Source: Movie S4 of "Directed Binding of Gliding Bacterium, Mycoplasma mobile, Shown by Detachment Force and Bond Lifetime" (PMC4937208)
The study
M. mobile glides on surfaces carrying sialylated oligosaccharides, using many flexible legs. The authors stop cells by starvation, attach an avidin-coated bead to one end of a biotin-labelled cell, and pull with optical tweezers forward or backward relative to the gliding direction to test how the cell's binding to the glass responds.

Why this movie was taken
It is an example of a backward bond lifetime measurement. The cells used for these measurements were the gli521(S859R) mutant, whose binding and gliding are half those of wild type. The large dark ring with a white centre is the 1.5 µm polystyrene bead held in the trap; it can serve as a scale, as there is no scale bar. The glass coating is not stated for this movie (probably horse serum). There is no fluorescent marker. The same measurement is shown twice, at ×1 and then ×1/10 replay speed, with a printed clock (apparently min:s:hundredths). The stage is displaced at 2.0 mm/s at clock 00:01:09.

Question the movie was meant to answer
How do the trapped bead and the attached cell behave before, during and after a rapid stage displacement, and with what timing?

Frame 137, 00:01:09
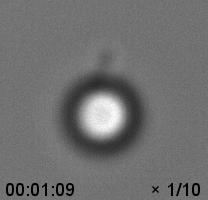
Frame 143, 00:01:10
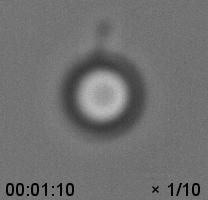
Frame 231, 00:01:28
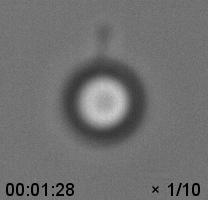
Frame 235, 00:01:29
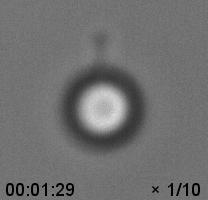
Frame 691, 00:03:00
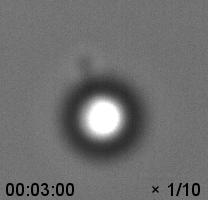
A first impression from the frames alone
Cell-bead extension stays nearly constant while load falls several-fold, so the bridge behaves like a taut tether more than a simple spring. Seen: the spacing jumps by about 0.15-0.2 µm at the pull. It then barely changes through the large slip, although bead displacement drops to about a third of its peak. About 0.12 µm of extra spacing remains through the long low-load hold and is lost only at the final release. A linear spring should have shortened by about two thirds at the first slip. Inference: slack was pulled out at the start (link, membrane fold, hinge or internal skeleton reaching a limit), or the cell has a strongly stiffening or hysteretic response. This qualifies the summary's simple elastic-stretch reading.

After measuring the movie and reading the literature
Jerked bacterium lengthens, then shortens less than expected
In one wall-less gliding bacterium jerked by a trapped bead, the bead-to-tip distance jumped by about a quarter of a micrometre and barely shortened at the first of two partial slips, though it did shorten at the second, so slack or a stiffening link fits better than a simple spring.

Not tested first: bead height was not calibrated, bead rotation in S4 was not tracked, laser power is unknown, and nothing marks the glass. No mechanism in the cell can therefore be named. The fast pull is one cell and one event.

The bacterium is anchored by its legs and held at the other end by a trapped bead. A linear spring would shorten in step with load. I tracked bead centre and cell tip; synthetic cells at known positions were recovered to within 0.6 px or better.

After the jerk the spacing grows 9.6 px at once and about 11 px later (about 230 to 270 nm at an inferred 24 nm/px). At the first partial slip bead displacement halves, but spacing shortens only about 1 px. At the second it shortens 3.4 px, and 2.2 px more goes before release. So length was held at 1 of 2 slips, and the first reader's 'lost only at the final release' is wrong. A linear spring still fails by 6-8 px. At the long low-load hold the cell is 6.9 px longer than before the pull although displacement is similar (3.3 v 2.65 px). The slow-pull cell in S2 also stays longer on reloading than on first loading, by 1.9-2.9 px in 4 of 4 displacement bins. Non-return is thus seen in 2 of 2 cells, though bead focus was not matched between bins.

Why? In S2 the cell is drawn out from beneath the bead while displacement is almost zero, which suggests slack or rolling. I first thought that a rigid, tilting link explained everything afterwards. A direct test went against it: a length-displacement curve that saturates fits S4 better (BIC -406 v -285 over the whole loaded period), and in S2 the link lengthens 3 px at flat bead image radius. A compliant but stiffening link, after slack removal, is now the better reading. Neither curve predicts the pre-pull length or the 1.4-2.1 px creep in the first hold.

The paper states cell elongation in words, and its Fig 4A 'Backward' trace is almost certainly this recording. One mismatch remains: a pre-pull offset of about 42 nm there, 64 nm here. No viewed figure, including Figs 3 and S1, plots spacing. In the movie 7.2 of the 8.9 px retreat is tip motion, so bead-tip lengthening is about a fifth; leg yielding and stage settling are not separated.

Nonlinear, hysteretic tethers are known elsewhere (PMC4256016). What is new is a small measurement in two cells, and two likely earlier reports could not be opened.

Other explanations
1. Rigid link after slack removal, with all later change due to tilt (about 15%). Fits frames 239-671 at 0.32 px, but is worse than a saturating curve once hold 1 is included and fails in S2 at flat image radius.
2. Material plasticity or viscoelastic hysteresis of the cell, with no geometric slack (about 15%). For: creep in hold 1, longer on reloading. Against: the S2 cell is visibly drawn from under the bead first.
3. Bead rotation as the sole cause (about 5%). Not measured in S4.
4. Simple linear spring (under 2%). Misses by 6-8 px.
5. Constant-force membrane tether (about 2%). Spacing follows load in steps.
6. Tracking or focus artefact (about 1-3%). The control error is at most 0.6 px against 7-11 px; but the 1.0 px change at slip 1 is near that systematic error, so only 'small' is claimed.

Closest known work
Nearest opened: PMC4937208 (the source): same recording, elongation stated in words and marked on a bead trace. Left as new: a measured bead-tip spacing, its nonlinearity and non-return in two cells.
PMC8262943 (opened, passages): Young's modulus of M. mobile about 20 kPa by HS-AFM; local indentation, not axial pulling.
PMC4256016 (opened, passages): strain-hardening v yielding tethers and hysteresis of E. coli fimbriae; same kind of nonlinear link, different organism.
PMC6935860 (opened, passages): detergent-elongated M. mobile cells and gliding heads; no trap load.
PMC8498583 (opened, passages): M. pneumoniae stall force and steps; no cell extension against load in the passages found.
PMC9675032 (abstract only, not opened): strain stiffening of Ndc80 in traps.
PMC5883615 and PMC3256606: not in the open collection, unchecked, and the likeliest places for an earlier report.

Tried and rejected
- Tilt-only explanation, my first preference: demoted after the model comparison and the S2 test.
- Linear spring in displacement or force: rejected.
- Free 2-D Gaussian fits: positions usable, amplitude and width unstable; replaced by axial profiles.
- First S2 tracker locked on the bead rim; replaced. Its blob peak still sits at the search limit from frame 661, so only the tip edge is used.
- S2 scale from ring fit failed; S2 stays in pixels.
- Bead-centre bias: a bright-area centroid gives the same 2.7 px pre-pull offset.
- Bead-rotation tracking in S4 was not done.

